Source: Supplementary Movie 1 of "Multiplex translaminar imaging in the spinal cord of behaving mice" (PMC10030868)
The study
The authors build a small wearable one-photon fluorescence microscope with custom microlenses and a long working distance, and use it to film the spinal cord of living mice, through a glass window on the back or through implanted microprisms.

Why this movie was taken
It is part of the testing of the microscope in live tissue, before the recordings in behaving animals. An anaesthetised wild-type mouse was injected behind the eye with FITC-dextran (2% w/v), a fluorescent dye that stains blood plasma. The lumbar spinal cord was filmed through a glass window over its dorsal surface; no microprism was used. Left panel: 75 µm focal depth; right panel: 125 µm focal depth. Grey level shows FITC-dextran fluorescence. Recorded at 45 frames per second. The printed clock runs from 00:00:00 to 00:10:05, probably minutes:seconds:frames or hundredths, so about 10 s; its format is not stated. Scale bar 50 µm.

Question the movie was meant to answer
What can be seen of the vessels and of the blood moving in them at this frame rate, and how do the two focal depths compare?

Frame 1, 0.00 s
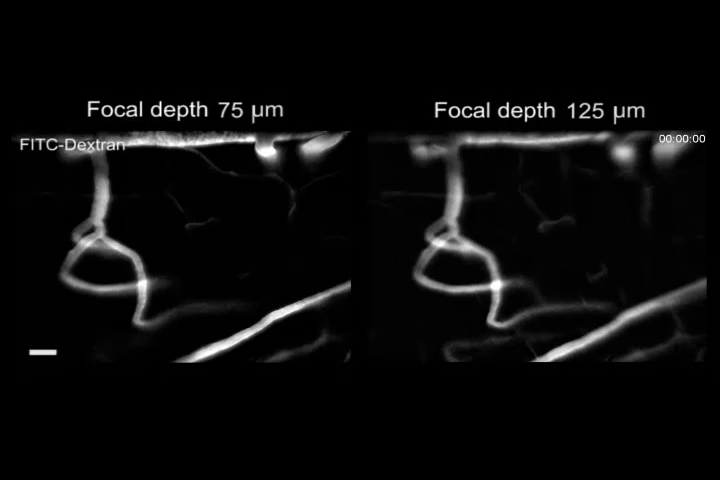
The blood vessels of the dorsal lumbar cord are filled with dyed plasma, and their network is captured here at one instant. In the mouse, surface arteries and veins connect through penetrating vessels to a capillary bed that supplies the dorsal horn and white matter. FITC-dextran stays in plasma and is excluded from red cells, so passing cells should appear as dark gaps in a bright lumen. The movie tests whether 45 frames per second can follow those gaps, and which vessels each focal depth resolves.

A wide vessel runs along the edge of the field, and its mottled lumen at 75 µm probably reflects packed red cells displacing plasma. It looks smoother at 125 µm, as expected out of focus. A trunk joins it and divides into looping branches, while a separate large vessel crosses the opposite corner. Artery or vein cannot be assigned without flow direction. A winding, capillary-like vessel leaves the wide vessel at 75 µm but is nearly lost at 125 µm, where other fine segments emerge, so the two planes sample different levels of the bed. Dye appears confined to lumens, consistent with an intact blood–spinal cord barrier, although background subtraction could hide slight leakage. One frame cannot yet show flow.

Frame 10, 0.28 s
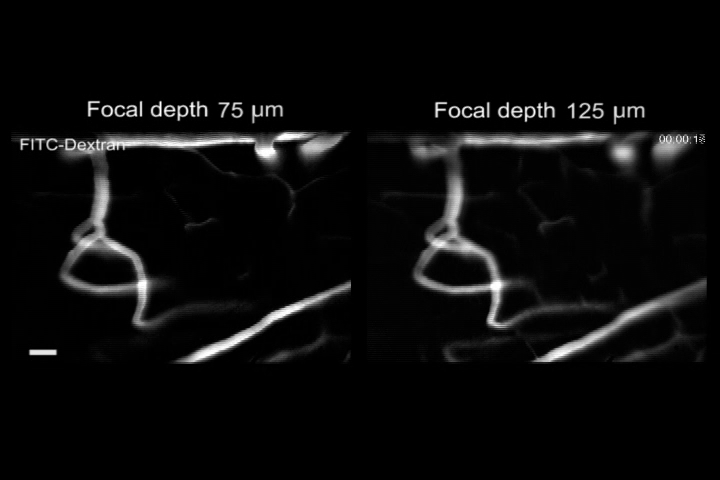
Blood pours from the bulbous vessel into the wide edge vessel and leaves in both directions. Toward the trunk, red-cell texture drifts at about 0.5 mm/s at 75 µm, so the mottling at 0.00 and 0.19 s belongs to moving blood and is largely replaced from one view to the next. On the far side, a bright pocket sits beside the bulb at 0.06 s and lengthens through a dim lumen to fill most of the stretch by 0.28 s, probably plasma-rich blood pushing out red-cell-rich blood. The bulb could be an ascending venule rising to the surface; in mouse cord such venules feed the dorsal spinal vein (PMC11014502).

In the isolated fine segment, a short bright stretch with dark gaps around it runs toward the hook between 0.21 and 0.27 s, at about 0.6 mm/s. It is probably a plasma gap between red cells. At 125 µm, the edge vessel also drifts toward the trunk and shows faint mottling at 0.19 s. No vessel visibly dilates, constricts or leaks.

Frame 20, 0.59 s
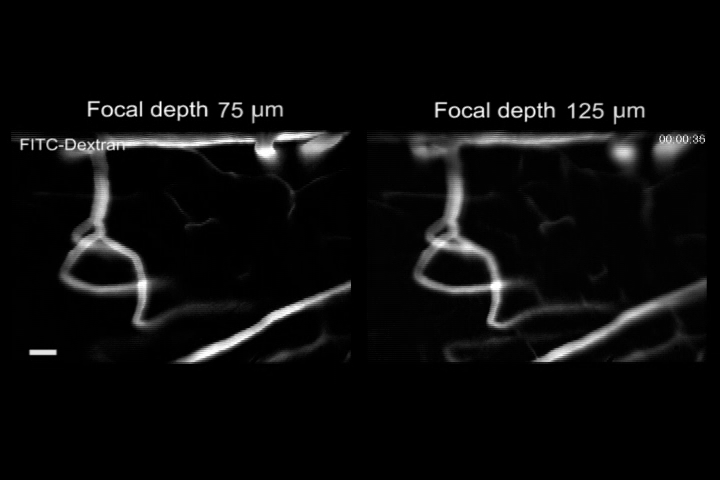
Blood in the wide edge vessel briefly stops and runs backwards in the 125 µm recording. Texture drifting from the bulb toward the trunk slows to a standstill by about 0.43 s, moves back toward the bulb until about 0.58 s, and then rests. Fine mottling is clearest from 0.37 to 0.46 s, as the cells slow and blur less, and fades by 0.50 s when they move again. The stretch beyond the bulb dims at about 0.54 s, as blood from the trunk side probably replaces the bulb's outflow. The trunk and its branches keep their places, so tissue shift cannot explain this.

At 75 µm the same vessel keeps flowing toward the trunk and its far stretch stays bright through 0.59 s, so the two panels do not show the same moments.

The isolated fine segment flows toward its hook at both depths. At 125 µm, its upper end darkens between 0.53 and 0.59 s while a bright, plasma-rich stretch moves down it. No dilation, constriction or leakage is visible.

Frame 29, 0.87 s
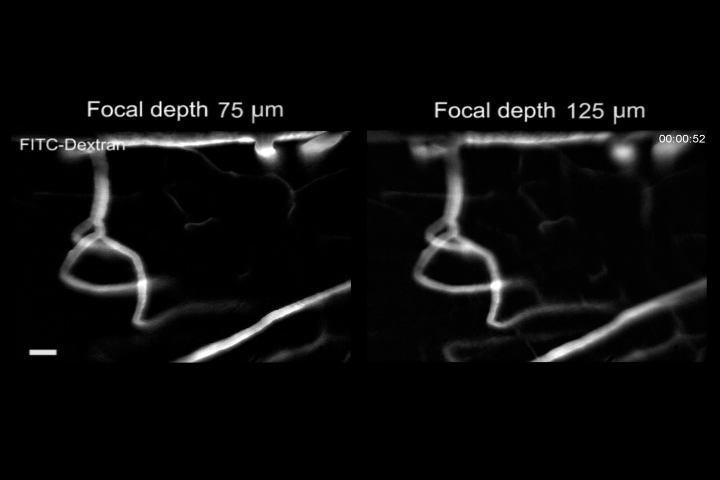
Red cells and plasma keep streaming through the isolated fine segment toward its hook. At 125 µm, a short bright stretch flanked by dark ones at 0.62 s has passed on by 0.68 s, when the upper half refills and a dim gap lies just before the hook. Tracked gaps travel at about 0.6 mm/s at both depths, so blood crosses the roughly 75 µm segment in about 0.13 s. That is a little below the 1 mm/s average reported for mouse cord capillaries (PMC11014502). In the hook, blood runs the opposite way, from its free end to the same bend, at about 0.5 mm/s. The two streams therefore meet and probably drain out of this plane.

In the wide edge vessel at 75 µm, mottling is clear at 0.62 and 0.75 s but weaker at 0.68 and 0.81 s. Flow toward the trunk slows to about 0.4 mm/s at the first two times and is faster at the others, so cells show when they slow. The pulsing repeats about nine times a second, probably the heartbeat. Calibres stay constant and no dye escapes.

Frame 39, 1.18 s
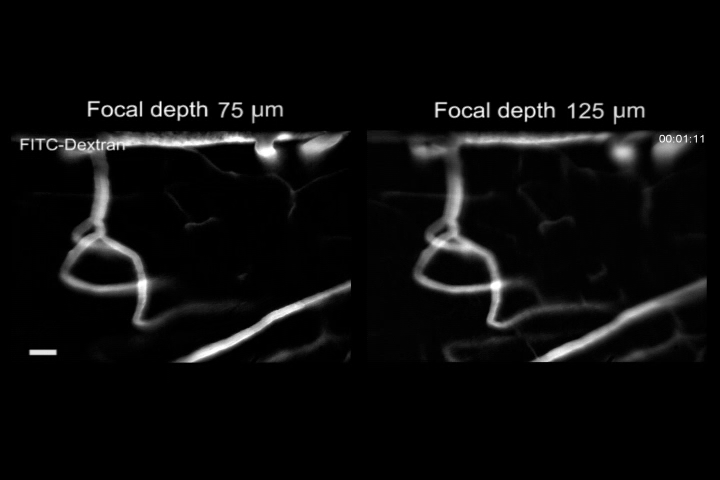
Blood in the wide edge vessel at 75 µm stalls and briefly runs backwards. Flow toward the trunk stops at about 0.95 s, and the texture then moves back toward the bulb, by roughly 50 µm, until about 1.10 s. A bright, grainy patch pushes in from the trunk junction and retreats again by 1.18 s. Blood crosses the mouth of the bulb from the trunk side, seen as a bright tongue leaning toward the far stretch at 1.0 s. That stretch dims within about 0.05 s, probably as red-cell-rich blood displaces plasma. A bright pocket beside the bulb at 1.12 to 1.18 s marks the bulb's own outflow returning.

Graininess is strong at 0.93 to 1.0 s and again from 1.12 s, around the two turning points, but fades at 1.06 s in mid-reversal; slow cells blur least. The bulb and the neighbouring large vessel hold steady, and the fine segment keeps flowing, so neither a focal shift nor a general halt in circulation explains this. Breathing may drive it, but one reversal cannot show a rhythm. At 125 µm, forward flow continues.

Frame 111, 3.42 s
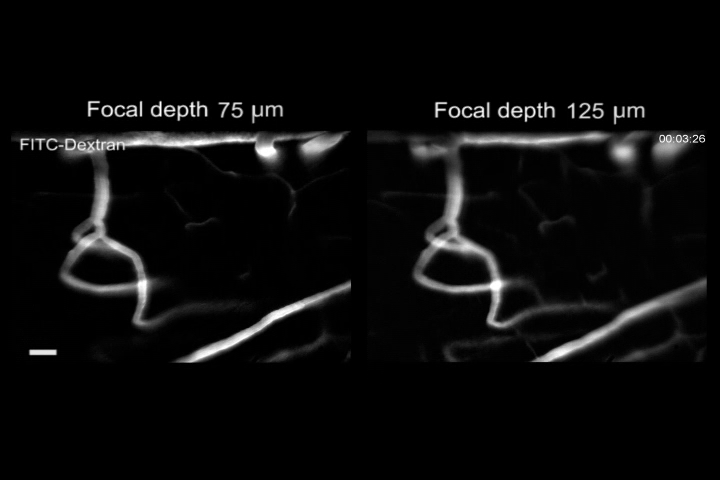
Blood in the wide edge vessel reverses again and again, so the earlier stall was not a one-off. At 75 µm, texture moves back toward the bulb at about 2.13 to 2.25 s and 3.29 to 3.42 s, and the far stretch is dim at 2.24 and 3.42 s. Between these, plasma-rich blood leaving the bulb refills that stretch from 2.3 s, and it stays bright along its length from 2.55 s until about 3.25 s. The cycle lasts about 1.17 s, slower than the 75 to 97 breaths per minute measured in isoflurane-anaesthetised mice (PMC4858227), but still most likely breathing under deeper or different anaesthesia. Faster pulses, about nine per second, also leave the bulb in both directions and are probably heartbeats.

On the trunk side, graininess is strong at 2.11 and 2.30 s but gone at 2.24 s, again appearing where flow turns and disappearing while cells move fast. At 125 µm, the same vessel reverses at other times, near 1.7 and 2.9 s, so the panels were not recorded together. Vessel layout is unchanged, with no visible leakage.

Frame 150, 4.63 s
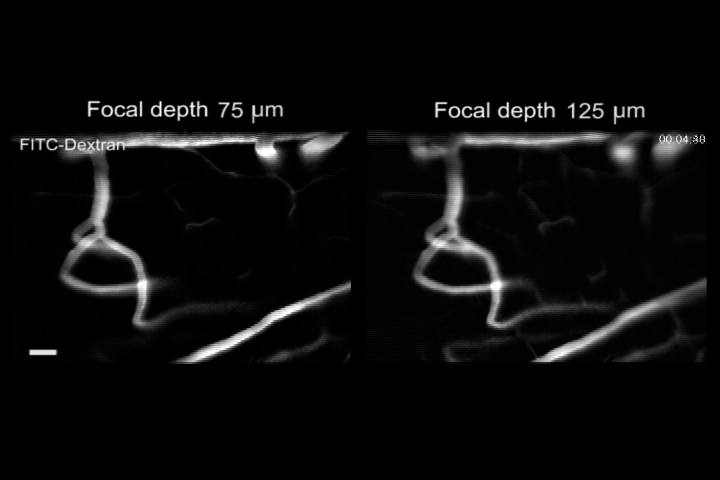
Blood leaving the bulb refills the far stretch after each reversal, and the cycle now repeats at the same length. At 75 µm, forward flow has resumed by 3.46 s. A bright front moves away from the bulb at about 0.2 mm/s, slowing as it goes, and the stretch is bright along its length from 3.82 to 4.41 s. Flow toward the trunk runs at about 0.5 mm/s over the same time, so plasma-rich blood spreads from the bulb in both directions. From about 4.48 to 4.60 s the flow reverses, a tongue of blood from the trunk side leans across the bulb's mouth, and the far stretch is dim by 4.63 s.

Inflow at the bulb fits a venule joining a vein. The trunk supports this: blood in its looping branches converges and rises through it toward the edge vessel at about 1.5 to 2.5 mm/s. Two fine vessels also unite in the winding capillary and drain the same way.

At 3.60 s, red-cell mottling appears at both depths. At 125 µm, the reversal comes near 3.9 s. Vessel layout is unchanged and no leakage appears.

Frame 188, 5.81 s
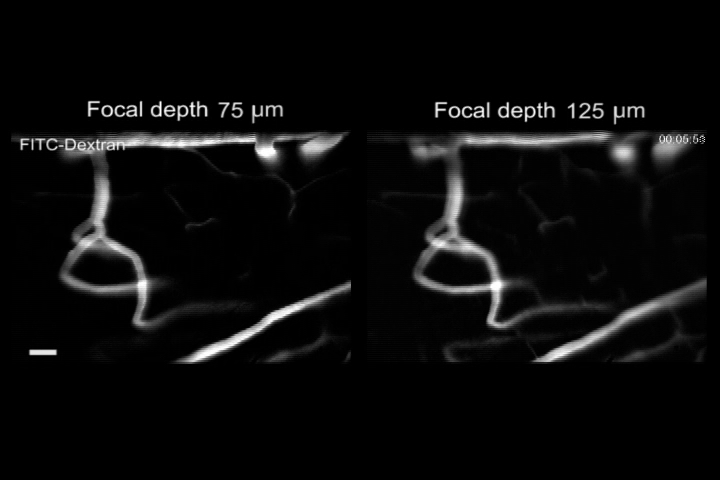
Blood in the wide edge vessel completes another breathing-length cycle. At 75 µm, the bulb's plasma-rich outflow resumes at about 4.65 s, fills the far stretch by 5.03 s and keeps it bright to 5.40 s. Flow then reverses at about 5.68 to 5.80 s, and the stretch is dim at 5.81 s. The repeat strengthens the case for breathing, still without a respiration record.

On the trunk side, two streams share the vessel. At 5.03 s a smooth, bright band lines the inner margin while the outer lumen is mottled, probably plasma-rich blood running beside red-cell-rich blood. The pulses that leave the bulb travel along this limb toward the trunk, so the bulb probably supplies at least part of the band. It becomes weaker and grainier by 5.81 s, just as the far stretch dims. Both changes follow from one event: flow stops and reverses, so the bulb's outflow is cut off on each side and slow red cells become visible.

The fine segment and the right branch of the loop keep their direction and speed through these reversals, so the disturbance is local to the edge vessel. At 125 µm, its reversal comes near 5 s. No leakage is visible.

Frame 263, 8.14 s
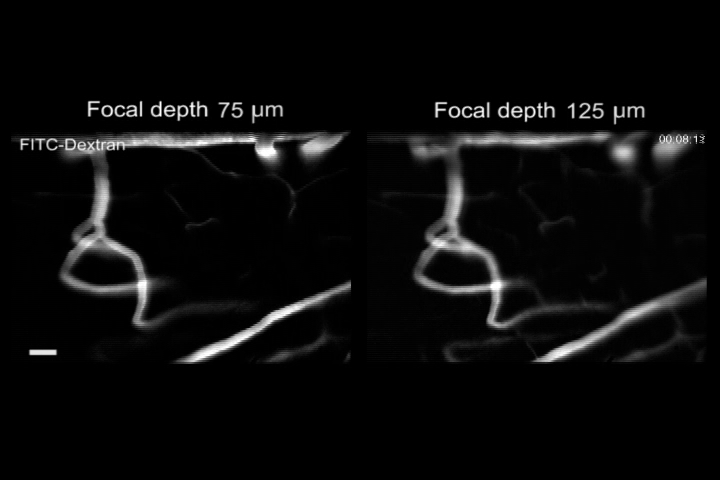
Blood in the wide edge vessel keeps its rhythm of outflow and brief reversal. At 75 µm, texture runs back toward the bulb at about 6.87 to 6.95 s and 8.01 to 8.12 s, and the far stretch is dim at 6.96 and 8.14 s. In between, it brightens beside the bulb at 7.11 s, is bright along its length from about 7.3 to 7.7 s and declines gradually before the next reversal. The cycle remains about 1.17 s, probably set by breathing.

The refilling front covers about 45 µm in 0.23 s, near 0.2 mm/s. Flow in the limb toward the trunk is itself only about 0.5 mm/s, so a plasma front carried slowly out of the bulb is a plausible reading. The slower front suggests that less of the bulb's outflow takes the far route, or that it meets blood coming the other way. On the trunk side, the outer lumen is bright and grainy at 8.14 s, when flow is turning and the cells are slow.

At 125 µm, the vessel reverses near 6.0, 7.0 and 8.0 s, a slightly faster and less even rhythm, so the depths were filmed at separate times. Vessel layout is unchanged and no leakage is visible.

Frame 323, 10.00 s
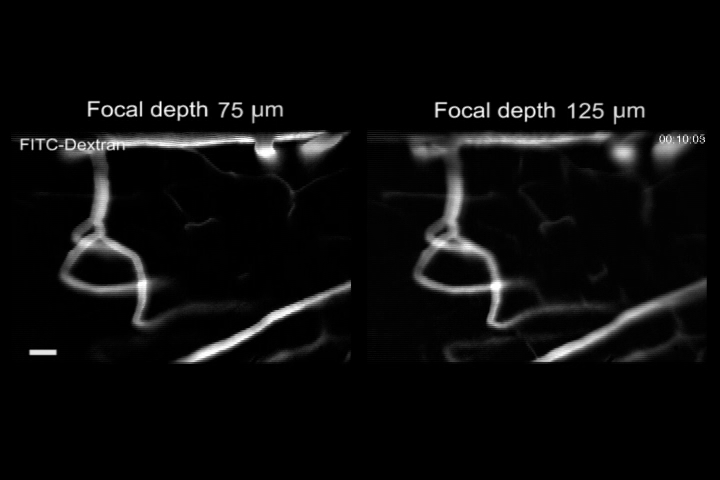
Blood in the wide edge vessel completes another cycle and ends the movie partway through the next. At 75 µm, the stretch beyond the bulb is bright at 8.82 to 8.98 s. Flow reverses at about 9.13 to 9.22 s, the stretch is dim by 9.25 s, and it refills from the bulb from 9.30 s, with a front moving outward at about 0.2 mm/s. It is bright along its length from 9.69 to 10.00 s. Eight dim states since 1.02 s average 1.17 s apart, probably breathing-linked. On the trunk side, red-cell graininess returns at 9.13 to 9.25 s, around the turning points, and smooths by 9.41 s once flow toward the trunk is fast again.

At 125 µm, reversals come near 9.0 and 9.95 s, so this depth has the same behaviour on its own timing.

Overall, 75 µm best shows blood texture and the winding capillary, whereas 125 µm reveals other fine segments. Direction can be read in the edge vessel, the loop and the fine segment at both depths. Vessel layout stays constant without visible leakage.

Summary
Blood carries dyed plasma through the cord's vessels, while red cells, which exclude FITC-dextran, darken and texture the lumen. Layout held for 10 s with no visible leakage. Blood rises through the looping branches and trunk toward the wide edge vessel, and the winding capillary drains there too, so the edge vessel is probably a vein. The bulbous vessel also feeds it, sending blood toward the trunk at about 0.5 mm/s and more slowly along the far stretch.

The main event is a rhythmic reversal. At 75 µm, flow in the edge vessel stops and runs back toward the bulb for about 0.1 s (0.97–1.10, 3.29–3.42, 9.13–9.22 s), every 1.17 s, or about 51 per minute. The far stretch dims each time, then refills from the bulb at about 0.2 mm/s. Breathing probably drives this. Pulses about nine per second, probably heartbeats, ride on the flow.

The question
The movie answers it well. Architecture is clear at both depths. Individual red cells were not securely followed, but moving texture gives direction and speed: about 0.6 mm/s in the isolated fine segment and 1.0–1.2 mm/s in the right branch of the loop, at both depths. The clock and the stated frame rate differ by about 7%, so speeds and rates carry that uncertainty. Texture and the winding capillary are best at 75 µm; other fine segments and lower branches emerge at 125 µm. The same vessel reverses at 125 µm too, but near 0.5, 1.7 and 2.9 s and about every 1.05 s, so the panels were not recorded simultaneously.

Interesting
1. The edge vessel reverses while the fine segment and the right loop branch do not. A pressure wave reaching the surface veins from chest or abdomen would fit; in people, breathing modulates venous flow out of the head (PMC9405895). The reversal is certain, its cause only probable. The tissue shifts by less than half a micrometre in step with it. Recording respiration and heartbeat, and changing breathing rate with a ventilator, would test it.

2. The far stretch's lit lumen narrows in each dim phase. Blood from the trunk side, crossing the bulb's mouth as a tongue (1.0, 4.6 s), probably displaces the plasma-rich stream; wall compression is less likely but not excluded. Labelling wall and red cells separately would decide.

3. Mottling shows mainly when cells slow: at the turning points of each reversal (0.93, 1.12, 2.11, 2.30 s) and between heartbeats (0.62, 0.75 s). Its absence therefore does not mean fewer cells. Sparsely labelled red cells filmed faster would test this.

